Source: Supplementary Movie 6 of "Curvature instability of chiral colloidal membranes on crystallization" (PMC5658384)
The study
The authors mix purified filamentous M13KO7 viruses (stiff, left-handed chiral rods, 1.2 µm long and 6.6 nm wide) with the non-adsorbing polymer PEG 35k. The rods assemble side by side into flat sheets one rod-length thick. Cooling raises the osmotic pressure of the polymer and so the attraction between rods; the authors use it to study how the sheets pass from a fluid to a solid state. There are no cells in the sample.

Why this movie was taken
It is one of a series of membranes followed in real time through this change. The view is a single grey panel that appears to be differential interference contrast (DIC), seen face-on, with no fluorescent marker; grey shading reflects optical gradients, not a label. Kinetic experiments generally used 22 mg/ml PEG and cooling from 30 to 15 °C; the exact settings for this movie are not stated. The printed clock runs from 00:00 to 01:16 (apparently min:s). Scale bar 10 µm.

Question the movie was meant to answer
What happens to the interior, surface and edge of the membrane over time, and where do any changes begin?

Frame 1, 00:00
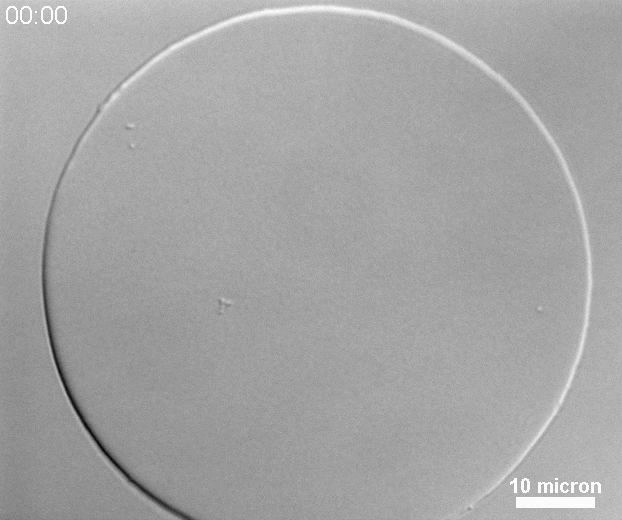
The membrane is a single layer of M13KO7 viruses standing side by side, so in this face-on view we look down their long axes. No glue or lipid holds them together: PEG coils cannot fit between closely packed rods, and the osmotic pressure of the excluded polymer pushes the rods together. In fluid membranes of this kind, rods diffuse sideways and bob along their axes. Because the rods are chiral they prefer to twist relative to their neighbours, but a flat layer of parallel rods cannot twist throughout, so in related membranes the twist is confined to the edge, where rods tilt. Cooling strengthens the attraction and should favour tighter, ordered packing, and the experiment asks where that order starts and what becomes of the twist and the edge.

At 00:00 the membrane looks fluid. Its interior is even, with no facets, cracks or domain boundaries, and its outline, roughly 70 µm across, is smooth and nearly circular, as expected when line tension can round up a sheet that flows. The bright-to-dark change around the rim is DIC shear, not a difference in the edge. A slight kink in the rim and a few interior specks, probably small aggregates or adhering particles, are possible starting sites, but nothing yet shows solidification. A still frame cannot prove fluidity.

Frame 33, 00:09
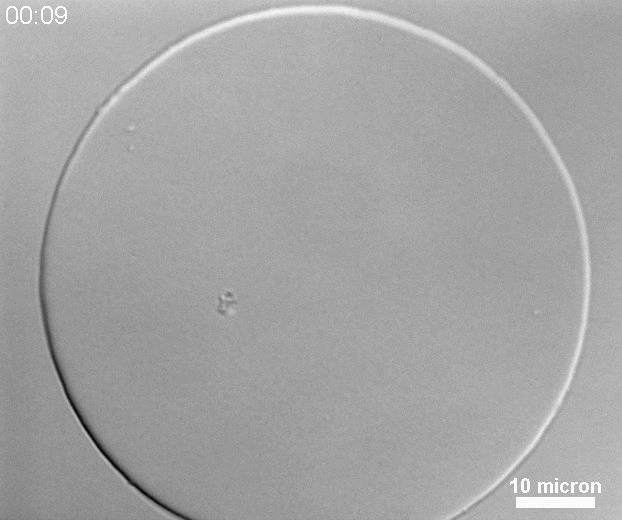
The membrane is probably beginning to solidify at a single interior site. The irregular cluster left of centre, about 2 µm across at the start, gradually becomes a rough patch about 3 µm across, more clearly after about 4 s. The nearby pair of specks and the one near the far rim do not grow, which argues against a focus shift as the whole cause. A pre-existing aggregate or defect could lower the barrier to ordering, so that stronger depletion attraction locks neighbouring rods into tighter packing around it (heterogeneous nucleation). The patch's uneven DIC relief suggests rods there are tilted or offset along their axes, making the surface rough, but DIC does not reveal their packing. Accumulating or reorienting debris remains possible; continued spread into the sheet would favour nucleation.

Elsewhere the interior stays even, and the rim stays smooth and round with its kink unchanged, so the edge shows no sign of starting the transition.

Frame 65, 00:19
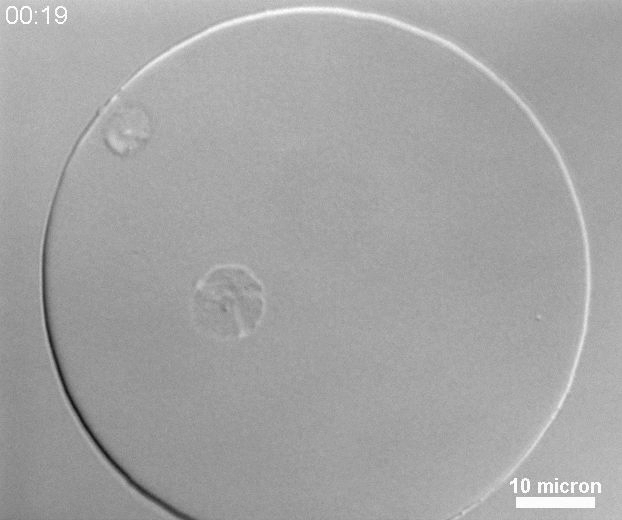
The membrane is solidifying from separate interior sites, and each ordered domain is growing into the surrounding fluid. The first patch spreads from about 3 to 9 µm across. From about 00:12 the upper speck of the pair near the kinked rim starts a second domain, now about 6 µm across, which has overrun its lower neighbour. I earlier used that pair's lack of growth to set it apart; it was only slower to nucleate. Spread far beyond the starting specks makes debris unlikely.

Once established, both fronts advance at roughly 0.35–0.4 µm/s and neither slows as its domain widens, suggesting that growth is limited by rods locking into the solid at the front rather than by slow diffusive supply. The domains have opposite contrast, the first dark with a bright border and the second bright with a dark border, perhaps because the sheet bulges to opposite sides there or the rods tilt differently. Radial lines appearing inside them are probably domain walls that hold the twist or height mismatch trapped as packing tightens.

The sheet between the domains stays even, and the rim remains nearly round, without a solid front growing inward from it.

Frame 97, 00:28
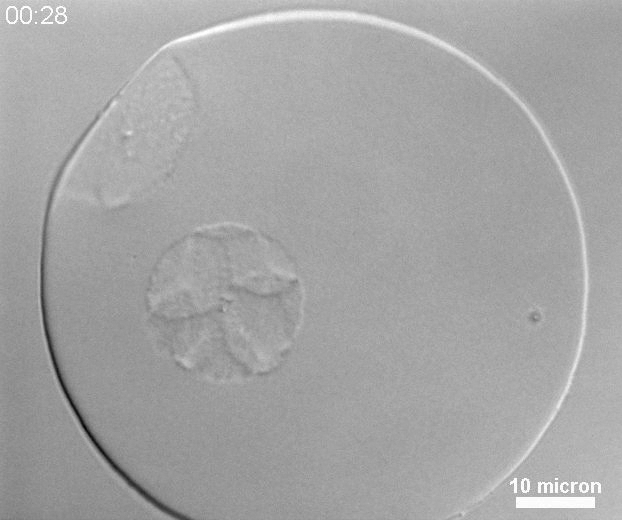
The solid fronts have sped up, and solidification now reshapes the membrane's edge. The first domain widens from about 9 to 20 µm, its front advancing near 0.6 µm/s against just under 0.4 µm/s before; continued cooling may be increasing the drive to solidify. The front stays nearly circular, so rods join about equally fast in all directions. The radial lines lengthen into five or six ridges from the nucleus to the front, probably walls between sectors whose rods tilt or shift differently as packing tightens.

The second domain reaches the rim at about 00:20–00:22, and the adjoining edge straightens into a 20 µm flat side with a corner at its upper end. Tighter packing or loss of edge twist could pull this edge inward; the rim beside fluid membrane remains curved.

Around 00:27, the speck near the far rim begins enlarging to about 2 µm, probably a third nucleation. The sheet between domains remains even.

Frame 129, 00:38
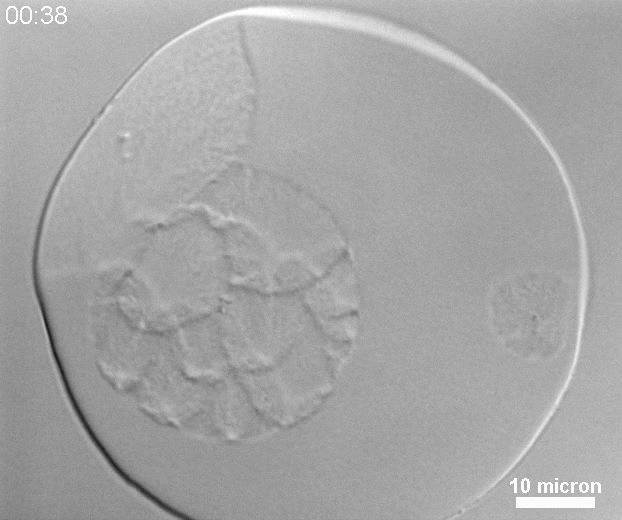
The solid is taking over the sheet from three centres, and the two older domains have now met. The first widens from about 20 to 35 µm, its front moving near 0.7–0.8 µm/s. The far-rim speck is confirmed as a third nucleus, now a roughly 10 µm domain at or almost at the rim. The first two touch at about 00:33–00:35; their boundary then develops a jagged relief seam, suggesting that their rods are mismatched in height, tilt or packing direction. Inside the first domain, the ridges branch into scalloped steps, perhaps because packing strain or trapped twist is relieved by shifting groups of rods along their axes.

The second domain's front sweeps along the rim, carrying the corner about 10 µm. The side I called flat is now gently curved, so simple inward pulling cannot explain it. Beside the fluid ahead of this front, the rim blurs from about 1–1.5 to 2 µm wide. The edge is probably leaving the focal plane there: a stiff, twisted or bulged domain can bend the soft fluid sheet around it, so the membrane may be starting to buckle out of plane. A change in edge tilt is also possible. The remaining fluid stays even.

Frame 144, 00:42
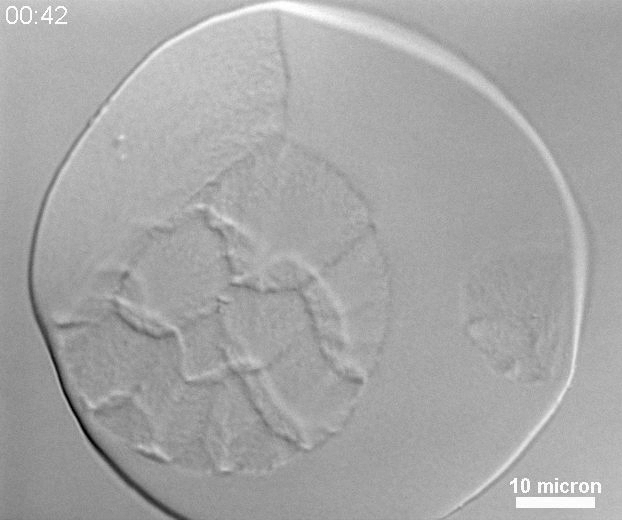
The solid is invading faster and has reached the membrane edge at three places, each time growing outward from the interior. The first domain widens from about 35 to 42 µm, its front moving near 0.9 µm/s, consistent with a rising drive to solidify as cooling continues. By 00:42 it touches the rim, closing the fluid gap between itself, the second domain and the edge. The third domain grows to about 15 µm and now clearly sits against the rim, which straightens beside it and gains a corner where solid meets fluid. Next to the fluid between the second and third domains, the rim blurs further, to about 2.4 µm, so that stretch of edge is probably bending farther out of the focal plane between two solids.

Behind the fronts, the solid keeps changing: scalloped steps in the first domain join into longer, kinked ridges, probably as groups of rods shift to relieve packing strain or trapped twist. Part of the older seam with the second domain loses relief, so some height or tilt mismatch between the two solids may relax. The remaining fluid stays even.

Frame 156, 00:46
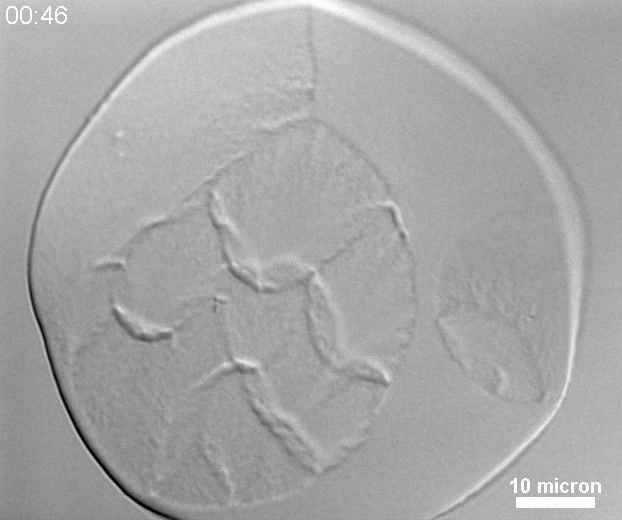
The solid keeps advancing while its own surface relaxes, so rods go on rearranging behind the fronts. In the part of the first domain that recently reached the rim, relief disappears in order: the rim end of the seam with the second domain fades by about 00:43–00:44, the nearby scalloped steps flatten or run out toward the rim, and then the zigzag link between interior ridges dissolves by about 00:45. A finely textured, nearly level area remains. Contact with the free edge probably gives offset or tilted rods somewhere to release strain or trapped twist. The ridges are therefore mobile, not fixed grain boundaries. Deeper in, the surviving ridges persist or shorten, and a new step rises at the front facing the third domain.

All three fronts move at about 0.8–1.2 µm/s, no longer clearly accelerating. The second and third domains carry their rim corners about 4 µm along the edge, and the third becomes two-part, with a smoother lens beside a rougher region. The fluid between them stays even, its rim broad.

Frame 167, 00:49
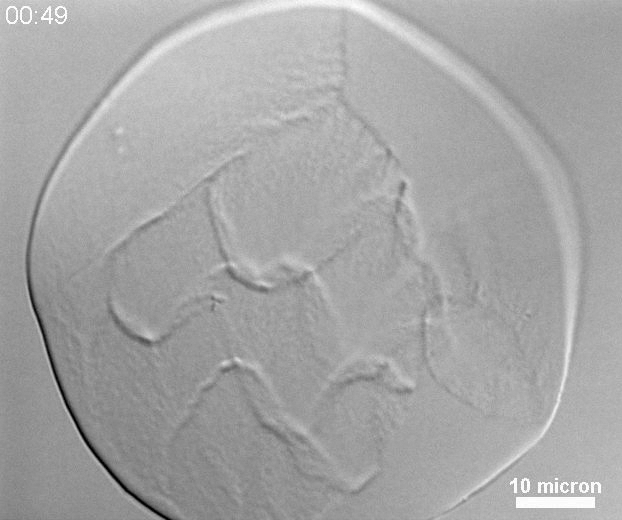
The solid is now closing off the remaining fluid while its internal ridges relax into smoother lines. The first and third domains meet at about 00:47–00:48, splitting the fluid into two pockets, each bounded by solid and a stretch of rim. A crooked relief seam forms at the contact, so the two solids probably differ in rod height, tilt or packing. The third domain's sharp lens spreads and loses contrast, and the first domain's nearby ridge fades along its middle, leaving a free-standing arc. This follows contact with another solid, so my emphasis on the free edge was too narrow: joining domains may also release offset or twist.

On the opposite side, the short spur on the seam with the second domain disappears and the seam straightens. Other ridges thin and curve smoothly, as if they carry an energy cost per length, while the original nucleus stays put, so they are moving through a largely stationary sheet. The second and third domains carry their rim corners about 4 µm farther; the rim beside the upper fluid pocket stays broad.

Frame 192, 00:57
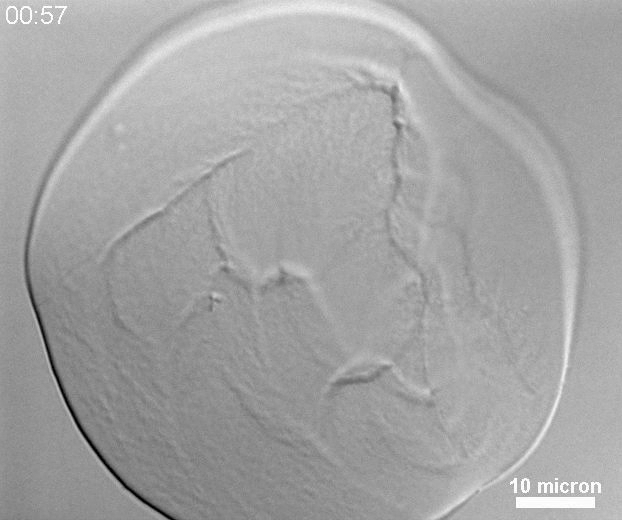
The solid is consuming the last fluid, and the membrane is buckling out of one plane. The second and third domains' specks lose much of their contrast and the upper and side rims stay blurred, while the first nucleus and the rim beside it stay crisp. A focus change alone would not split the sheet this way, so parts of it now probably sit at different heights. The rim is broad beside solid as well as fluid, so breadth marks height, not fluidity.

The first and third domains zip together: from 00:49 to about 00:54 the dark seam runs roughly 12 µm along the first domain's front to meet the second domain. That is faster than the second front, which sweeps the rim at a steady 1 µm/s, probably because two fronts meeting at a shallow angle make their contact point race ahead. The seam opens into a strip about 4–5 µm wide with a dark and a soft bright border, probably a broad fold or wall.

As the upper fluid pocket shrinks, its rim flattens by about 00:53 and then bends inward; a shallower dent forms at the lower pocket. Line tension alone would not dent a free edge, so buckling or denser solid drawing in rods is likely.

In the first domain, the left loop and lower diagonal ridge largely fade. The central W-shaped ridge weakens only slightly, and another ridge closes into a lens joined to the seam.

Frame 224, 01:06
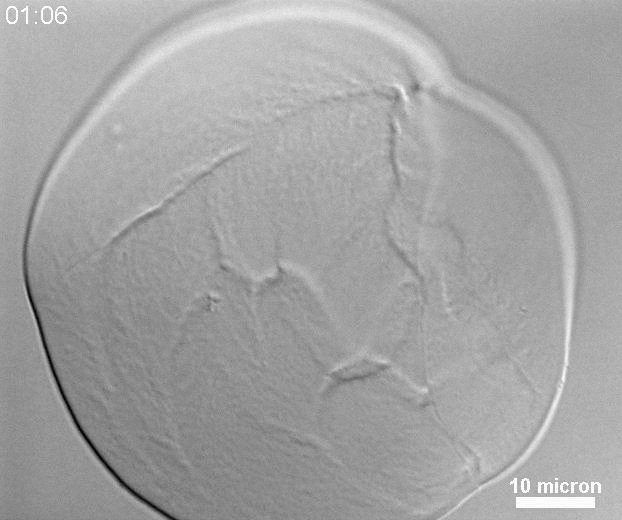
The membrane finishes solidifying, and its three domains are now joined along seams that reach the edge. The last fluid disappears from the lower pocket by about 01:00 and from the upper one by 01:00–01:02, as the fronts meet and their seams run out to the rim. The upper rim's shallow dent sharpens into a notch where its seam arrives; the lower seam also ends at a shallower dent.

Neither dent visibly rounds out by 01:06. Line tension would smooth the rim of a flowing sheet, so this persistence supports a solid that resists shear. The notches lie where the last fluid froze. Tighter packing may have left too few rods to fill the gap, or mismatched solids may have buckled the edge there; the rim on both sides of the upper notch remains blurred, which favours some bending out of plane.

After 01:02 outlines barely change, but rods still adjust: what is left of the left loop fades, and the dark border of the wide strip between the first and third domains thins in places. Fine streaks fanning from the upper junction may record strain. The central W-shaped ridge, the closed lens and the straight seam between the first and second domains keep most of their relief, so these walls are perhaps pinned or hold trapped twist.

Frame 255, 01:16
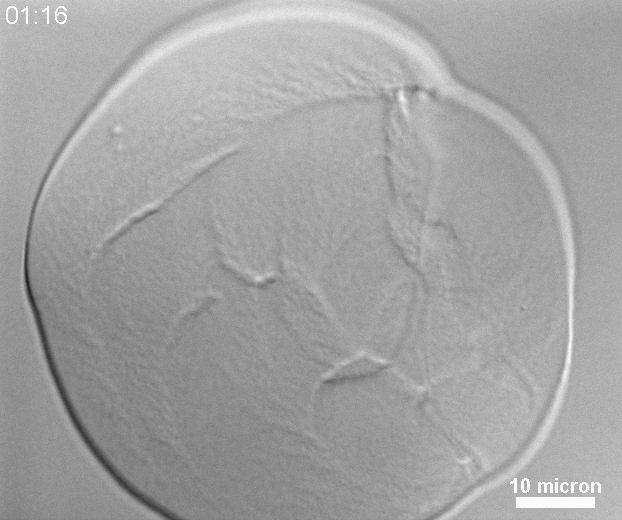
The membrane has now settled into an arrested solid that keeps its defects and is not flat. Over 10 s the outline hardly changes: the upper notch and shallower lower dent persist, with no sign of the rounding expected if line tension could make the rods flow. The three domains also fail to merge into one smooth sheet, probably because rods locked in the solid cannot rearrange enough to remove their mismatch.

At about 01:10–01:11 the focus shifts, and the sheet answers in opposite ways. The first nucleus and the rim along the lower left and lower right blur, while the second and third domains' specks, the second domain's fine texture and the side rim near the third domain sharpen. These regions must therefore lie at different heights: the solid sheet is buckled across its width. The weakening of the nucleus and nearby ridges here should not be read as healing.

The central ridge, closed lens and straight seam between the first and second domains survive the shift. The strip between the first and third domains keeps its two borders and now shows sharper texture between them, consistent with a trapped wall of tilted or height-shifted rods. Order thus began at interior sites and reached the edge last, leaving a notched, ridged and buckled sheet.

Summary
M13KO7 rods stand side by side in a one-rod-thick sheet, pushed together by the osmotic pressure of excluded PEG. At 00:00 the sheet looks fluid, with an even interior and a round rim. Cooling should strengthen the attraction, and rods appear to lock together around interior specks: the first by about 00:09, a second from 00:12 and a third near the far rim from 00:27. Fronts accelerate from about 0.4 to 1 µm/s, then level off. The second domain reaches the rim at 00:20–00:22, the first meets it at 00:33–00:35 and touches the rim by 00:42, and the first and third join at 00:47–00:48. Ridges form behind the fronts, and many later move, fade or straighten, probably as tilted or offset rods relax. From about 00:36 part of the rim blurs, and by 00:57 the sheet seems to lie at several heights. The last fluid disappears by about 01:02. By 01:16 the sheet keeps its seams, some ridges, two rim dents and an out-of-plane buckle. Its solidity is inferred here from this arrested shape; in a companion movie, labelled rods wander in a fluid membrane but stay put in the bulk of a solid one.

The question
The movie answers where change begins clearly, for this one membrane. It starts at three interior sites, each at a speck visible at 00:00, and spreads outward (00:28, 00:42); no front starts at the rim, although two sites lie near it. The interior changes from even to ridged, then partly smooths, leaving seams (00:57, 01:16). The edge changes later, when fronts arrive: it gains corners, blurs in places and becomes notched. The surface becomes ridged and the sheet buckles: when focus shifts at 01:10–01:11, the first nucleus and lower rim blur while the second and third domains sharpen, so they sit at different heights. How high each part stands, how rods tilt inside a ridge and how they pack remain unknown, as does the temperature at each moment.

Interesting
1. All three domains start at specks already present, suggesting that aggregates or defects seed order. Domains in companion membranes with one or two nuclei also start at specks. I am fairly confident of the association, less of the cause, since a speck at the lower rim seeds no visible domain. Test: filter the virus or add marked particles, then compare nucleus number and onset.

2. Ridges move and vanish behind the fronts, often after a domain meets the rim or another solid. They may hold twist or height offsets that boundaries release. A nearly achiral membrane from the same study solidifies flat, with fine texture but no such ridges, which supports a role for chirality. The motion is clear; the mechanism is a guess. Test: map tilt with quantitative polarization microscopy and track sparsely labelled rods while ridges move.

3. The sheet buckles and dents where the last fluid freezes, yet its visible width stays near 69 µm, so any contraction is small or local. Mismatched twist between domains may bend the sheet, or tighter packing may leave too few rods. I am confident of the height differences, unsure of the cause. In a companion membrane, a similar dent disappears as the solid melts on rewarming, so it depends on the solid. Test: measure rod density and three-dimensional shape during cooling, with one and several nuclei and with rods of different chirality.

